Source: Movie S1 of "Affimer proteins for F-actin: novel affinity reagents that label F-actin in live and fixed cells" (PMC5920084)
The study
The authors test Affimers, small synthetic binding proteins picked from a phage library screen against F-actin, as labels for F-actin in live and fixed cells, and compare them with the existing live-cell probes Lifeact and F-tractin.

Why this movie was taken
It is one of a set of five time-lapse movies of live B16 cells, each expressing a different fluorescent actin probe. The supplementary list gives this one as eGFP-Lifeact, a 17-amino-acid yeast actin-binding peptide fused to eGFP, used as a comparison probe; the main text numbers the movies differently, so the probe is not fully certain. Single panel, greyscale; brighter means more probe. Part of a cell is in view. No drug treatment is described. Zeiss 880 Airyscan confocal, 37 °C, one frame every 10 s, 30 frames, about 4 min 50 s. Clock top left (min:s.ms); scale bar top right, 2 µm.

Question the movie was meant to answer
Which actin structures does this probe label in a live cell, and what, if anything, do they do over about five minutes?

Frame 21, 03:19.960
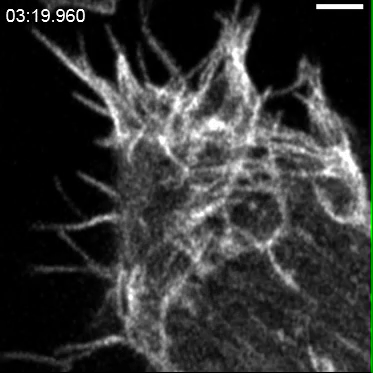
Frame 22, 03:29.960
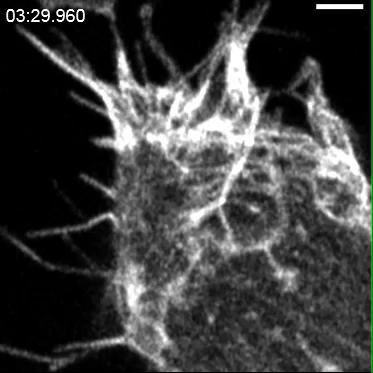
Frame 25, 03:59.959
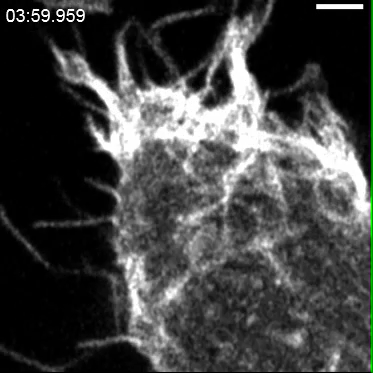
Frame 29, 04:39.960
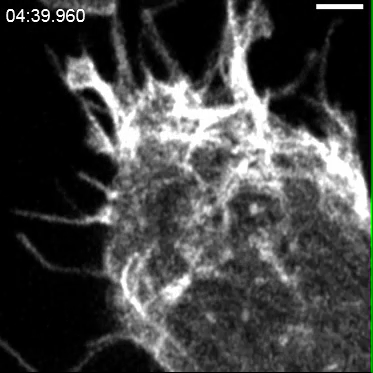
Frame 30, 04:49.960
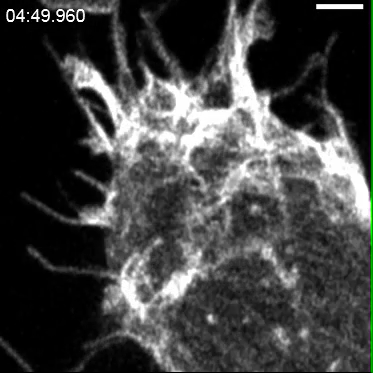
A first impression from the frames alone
A possible cell-wide sequence: the marginal band condenses, two spikes collapse into knobs, and the edge bulges at a distant site. Seen: patchy F-actin joins into a continuous marginal band (frames 21-25) while inner strands and arcs fade. The corner spike shortens and swells (frames 23-26), the tall central spike gains a lobe from about frame 26, and the lower side margin bulges outward from about frame 26 ahead of arcs that stay behind. The earlier notes treat these separately, but their order is consistent. Established: actomyosin contraction can raise cortical tension and internal pressure and drive bulging at weak cortex. Inference: one contractile pulse, perhaps triggered by RhoA or calcium, could link them. A brightness jump at frame 22 and a possible focus change are serious confounds, and this is one event in one cell.

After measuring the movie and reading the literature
Swelling spikes are real, a shared pulse is not shown
Late in this five-minute movie of one melanoma cell, two of three measured spikes swell and part of the edge moves out, but the bright band is mostly a sudden whole-image brightness step and the timing does not show one cell-wide contraction.

No test that would prove a contractile pulse can be run here: one cell, one episode, and no myosin, Rho, calcium, membrane or depth information. What can be measured goes mostly against it. Figure 6 prints this same cell in its Lifeact row, so the probe is settled.

Real shape changes exist. Two of three measured top spikes swell. The corner spike widens from about 0.65 to 1.57 um and its tip draws back from 5.24 to 3.97 um. The tall central spike gains a lobe, from almost nothing at frames 11-16 to 1.36 um2 at frame 28, without collapsing. The right spike does not swell and fades. One stretch of side margin advances about 0.5 um.

The condensing band is weak. Frame 22 jumps by 21% and much of the band saturates; none of the four other movies has such a step. Brightening frame 21 and clipping it reproduces frame 22's evenness (0.138 against 0.140), and at common scaling the band was at least as continuous in frames 1-4. Against my reading, evenness improves further after frame 22 and band/body rises about 10% by frame 25.

The cause of the step is unresolved. I first thought filopodia dimmed while the cell brightened, as in a focal shift, but that failed its control: both brighten, 1.09 and 1.19 fold, and the difference is ordinary. Aligned body stripes do fade over frames 22-24, which a gain change cannot explain, but filopodia stay sharp.

The proposed order fails. The central lobe starts at about frames 17-21 and a veil lies beside the corner spike by frames 21-22, so swelling does not follow the band. The lower side margin had protruded by frames 17-20 and retracts through frame 28, while the stretch just above advances.

A spike also swells in the F-tractin movie, frames 4-10, without a brightness step: 1 of 4 other movies. The Affimer movies show none, but Affimers label filopodia poorly. The full sequence appears in 0 of 4.

The simplest reading, inferred from texture, is an actin veil growing along filopodia and folding, like known spike-and-veil and tent-pole ruffles. Filopodia also bend and shorten on their own, and Rho pulses driving retraction are established elsewhere. Bleb inflation remains possible. I put a single pulse below 10% and see nothing new beyond extra examples. A membrane marker with z-stacks would decide veil against bleb.

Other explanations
1. One contractile pulse (Rho or calcium) tightens the band, shortens spikes and bulges weak edge: about 8%. For: events within about 90 s; corner spike shortens 24%; band/body +10% after the step; body stripes fade. Against: swelling starts before or with the band; only 1 of 3 spikes shortens into a knob; adjacent margin moves both ways; band no tighter than in f1-4; no myosin, Rho or calcium readout.
2. Local bleb inflation of the spikes: about 12%. For: rounded knob with a brighter rim at f26-28. Against: growth over about 50-70 s, actin present from the first swollen frames, folded outline. Untested without a membrane marker.
3. Twist or buckling of the filopodial shaft: about 5%. For: the shaft bends and shortens by f29-30. Against: a broad sheet, not a coil, appears first (f22-24).
4. Focus or gain alone makes everything: under 5%. Outline changes agree at fixed and scaled thresholds. As a cause of the step itself, either remains possible: stripe loss favours focus; constant filopodium width and rough uniformity favour gain.
5. Calcium-mediated actin reset: very unlikely; it removes cortical actin and builds perinuclear actin, neither seen.

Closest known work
Nearest: PMC11507850 (opened), review of membrane ruffles. Same: spike-and-veil linear ruffles form at the edge within about 1 min; 'tent-pole' ruffles carry an F-actin veil between filopodia-like poles that converge, cross and collapse. Differs: tent poles described in macrophages. Left as new: nothing beyond two more examples (one Lifeact cell, one F-tractin cell) in B16.
PMC5920084 (opened): source; cell printed, event not discussed.
PMC8960877 (opened): Lifeact filopodia bend, buckle, coil and shorten over minutes; no sheet-like swelling in the passages read.
PMC11378911 (opened): Rho pulses and waves drive edge retraction in endothelial cells; Rho-activating nocodazole causes contraction and blebbing. The pulse model, but with Rho and myosin measured.
PMC5140269 (opened): calcium-mediated actin reset; opposite redistribution.
PMC4167701 (abstract only): local lamellipodium advance and retraction around filopodium shafts.
PMC2639383 (opened, only abstract returned): Arp2/3 in filopodia, a possible basis for a veil.

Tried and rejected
Mirror-image focus argument: fixed boxes gave lateral filopodia x0.90 at 21->22 and x1.06 at 9->10, but the same box also dims at 20->21 (0.84) and 22->23 (0.86), and a position-independent measure gives x1.09 and x0.87 with rank 6 of 29: withdrawn.
Gross defocus at the left margin: not seen, filopodium width constant. Stage drift: frame shifts at most about 0.5 px. Spliced or repeated frames: correlation 0.91-0.94 throughout. Whole-field sharpness falls after f22, but saturation confounds it. Central-spike inscribed width at f26-28 (3.0 um) touches the box edge and was replaced by lobe area. Affimer14 movie: edge arcs stay bright while inner fibres fade, then reverse; focus or biology cannot be told. First script failed on an import.

